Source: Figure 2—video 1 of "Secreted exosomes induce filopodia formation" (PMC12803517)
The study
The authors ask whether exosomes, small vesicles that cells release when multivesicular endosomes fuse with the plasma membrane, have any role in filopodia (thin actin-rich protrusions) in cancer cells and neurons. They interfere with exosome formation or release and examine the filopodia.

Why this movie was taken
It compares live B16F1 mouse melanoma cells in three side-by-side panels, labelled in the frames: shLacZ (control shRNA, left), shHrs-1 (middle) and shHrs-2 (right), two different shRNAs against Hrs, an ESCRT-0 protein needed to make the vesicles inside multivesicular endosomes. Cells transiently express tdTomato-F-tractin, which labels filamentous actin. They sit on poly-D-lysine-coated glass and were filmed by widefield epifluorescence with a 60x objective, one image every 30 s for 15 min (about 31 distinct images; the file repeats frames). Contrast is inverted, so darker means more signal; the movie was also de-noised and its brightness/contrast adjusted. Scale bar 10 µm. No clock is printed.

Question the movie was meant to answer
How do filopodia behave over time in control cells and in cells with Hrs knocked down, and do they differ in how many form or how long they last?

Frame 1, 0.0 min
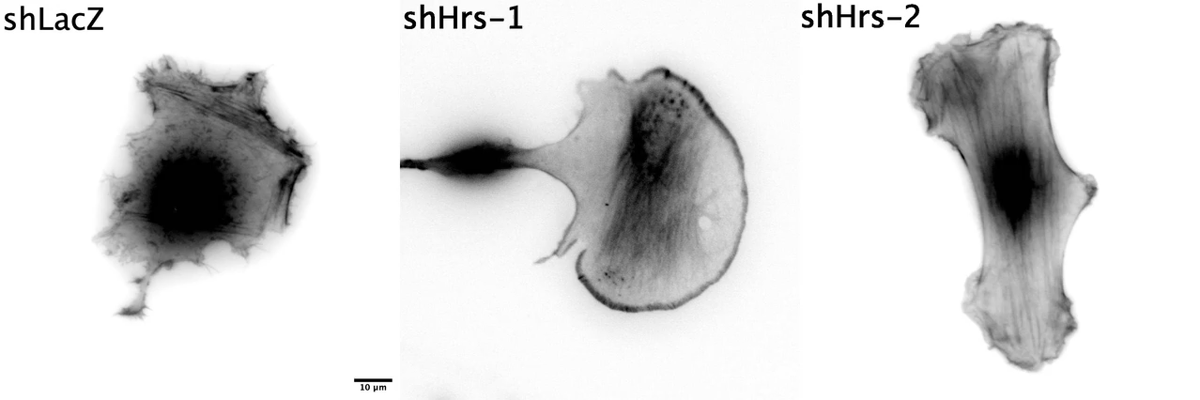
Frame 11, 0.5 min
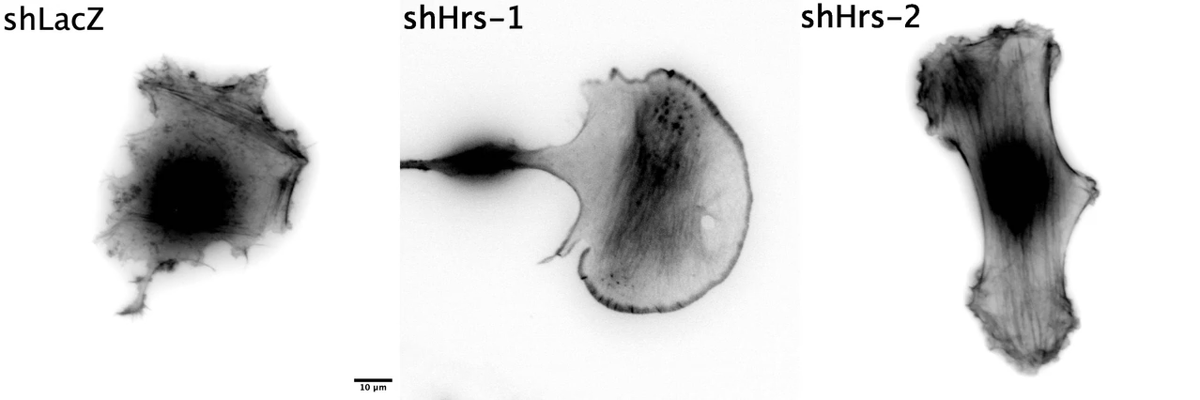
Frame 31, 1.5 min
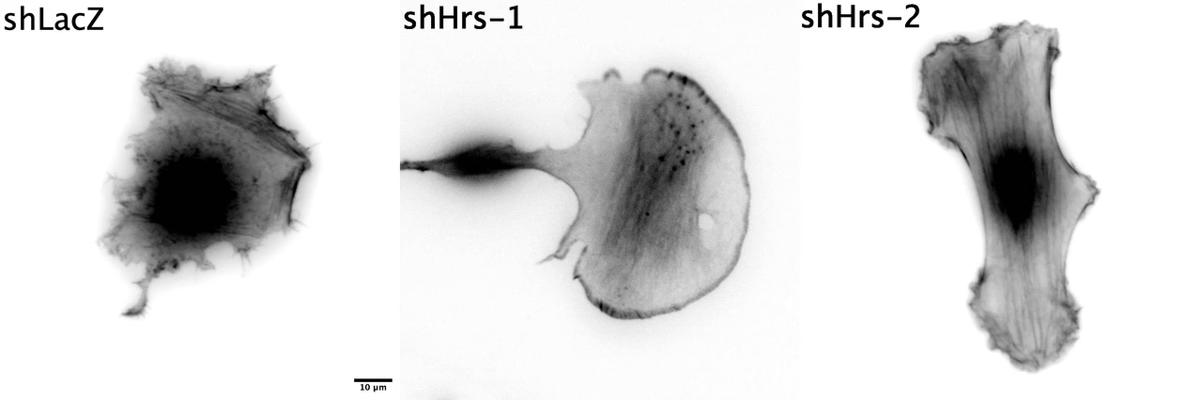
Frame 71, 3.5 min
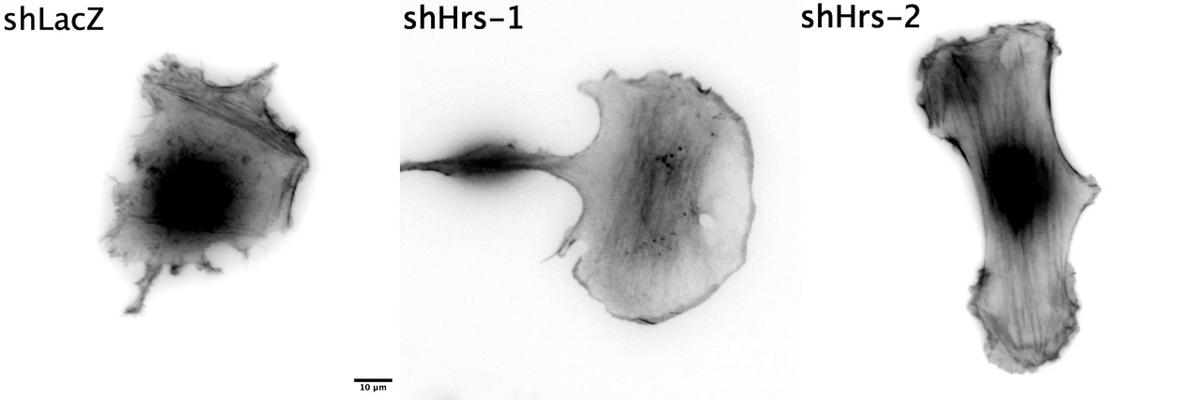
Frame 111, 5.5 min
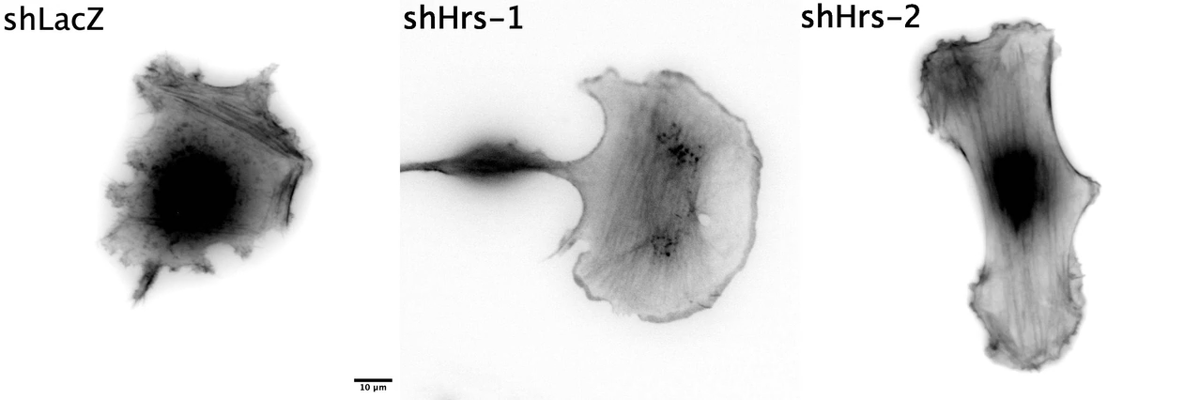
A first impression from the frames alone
A substrate-fixed, actin-free spot acts as a focus for fibres and appears to shrink and round up. Seen: the spot holds its place against outside debris while the cell moves forward by about 12 µm. Fine fibres already radiate from its border in the first minutes, before any arc. Early on it is oval with a pale tail on its lower side; later it is smaller and rounder, without the tail. Fibres focus tightly beside it from about 7 to 12 min, then loosen into a broader band. Inference: it could be a through-hole in the lamella that is closing, a particle or pillar under or through the cell, or an adhesion-free patch. A cell-borne vacuole is less likely because it does not travel with the cell. An adhesive or mechanical obstacle that collects contractile bundles in a moving lamella would be a useful natural experiment.

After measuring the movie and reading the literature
Actin fibres briefly gather beside a near-stationary clear spot
In one crawling melanoma cell (one spot, one cell), a clear spot about 3 µm wide hardly moves while the cell front advances 12 µm and the actin around it flows past, and for about five minutes actin fibres are brightest just behind it; whether the spot causes this, and whether it is a hole, an object or a vacuole, is untested.

This is one spot in one cell, and no channel exists that could identify it. Cause is untested.

The clear spot in the shHrs-1 cell is present in all 31 distinct images. While the front advances 11.8 µm, the spot has almost no net movement in that direction. Against an outside speck it creeps 1.3-2 µm sideways, so "fixed to the substrate" holds along the migration axis only.

Because internal structures of a lamella need not travel with the cell, I measured local flow, with a synthetic control that recovered its known shift. From 4 to 15 min the lamella 5 µm ahead moves rearward at 0.27-0.45 µm/min and actin below the spot moves upward at 0.24-0.90 µm/min, while the spot moves 0.06 µm/min or less in x. The spot is thus not carried by nearby actin. This overrides my earlier reading of whole-lamella registration and lowers the vacuole rival.

The spot becomes smaller, about 7.2 to 4.8 µm² by 9-10 min, then 5.0-5.8 µm²; an ellipse fit agrees in direction but is inflated early by the tail and covaries with lamella brightness. It stops shrinking, so no closure is seen. It does not steadily round up: it is most elongated in mid-movie. The front-side pale tail does fade.

Fibres do gather beside it, for a limited time. In 6 of 6 sampled images from 7 to 12 min the brightest point of the fibre boundary lies 1.8-3.3 µm from the spot's row; in 0 of 7 from 0 to 6 min; by 13-15 min it is 4.4-8.2 µm away. Small dots collect there first, at 4-7 min. Against a simple focus, the gradient field is not most radial about the spot, and about a fifth of equal boundary windows are as bright. Fusion of arcs at nodes is normal lamella behaviour, so coincidence remains open.

I favour a site held to the substrate: a pinned gap (35%) or a small particle (33%). A vacuole (20%) is not excluded; a second pale dot arising inside the lamella at 14-15 min speaks for it. Known transcellular tunnels carry an actin cable, not visible here. Depth did not discriminate.

The paper neither mentions nor plots it. Two other movies gave no repeat, and nothing links the spot to Hrs. The next step is transmitted light, a membrane dye, paxillin and myosin II over sparse beads or non-adhesive dots.

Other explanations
1. Vacuole, macropinosome or enlarged endosome: about 20%, lowered after a check. For: round, 2.5-3 µm, shrinks, slow creep, de novo second dot; Hrs acts on endosomes. My earlier support, that whole-lamella registration gives the same displacement as the spot (+0.8,-8.3 against -1.1,-8.2 px), is contradicted by local flow: the global value is dominated by the fibre-rich zone. Against: not carried rearward with the actin. Not excluded, since a vesicle need not follow actin flow.
2. Adhesion-free or thin patch with intact membrane: about 10%. For: incomplete darkness (0.62-0.85 of the lamella in front). Against: sharp rim; actin flow should carry a mere thin patch.
3. Display, focus or compression artefact: about 2%. Against: 31 of 31 images, constant edge width, same stage jitter as the cell (r 0.97).
4. For the fibres only: chance meeting of ordinary arc fusion with the spot. Not excluded; 19-21% of windows are as bright.

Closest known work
Nearest opened: PMC4714978, transverse arcs fuse during centripetal flow, often starting where dorsal fibres meet arcs, into thick bundles (U2OS). Same: fibres coalesce at a node, then a thick band. Left as new: only that here the node sits, for about 5 min in one cell, behind a clear near-stationary spot.
PMC5490010 (opened): transcellular tunnels in endothelial cells with an actomyosin cable, resealed by lamellipodia-like extensions. Same: round gap in one cell's sheet. Differs: toxin-induced, rim cable, closes; here no visible rim and a plateau.
PMC8590015 (opened): macropinosomes squeezed through gaps in actin, then round. Same: clear vesicle that rounds. Differs: moves inward, membrane markers, other cells.
Seen in search only, not opened: PMC6028553, PMC7511357, PMC8391736, PMC8553091.

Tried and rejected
Half-maximum segmentation leaked into the lamella, replaced by checks. Lower-edge debris rejected as reference: clipped by the frame, brightens, shifts about 14 px. Background phase correlation unusable. Scripts that failed or returned nothing were redone. Haze model over-predicts the lamella 1.1-2.1 times. Automatic pale-spot search not specific. Whole-pixel flow replaced by sub-pixel flow with a synthetic control; patches with low correlation or lag disagreement (8 µm ahead and up; all ahead at 0-3.5 min) not used. Whole-lamella registration as support for a vacuole withdrawn after a check.

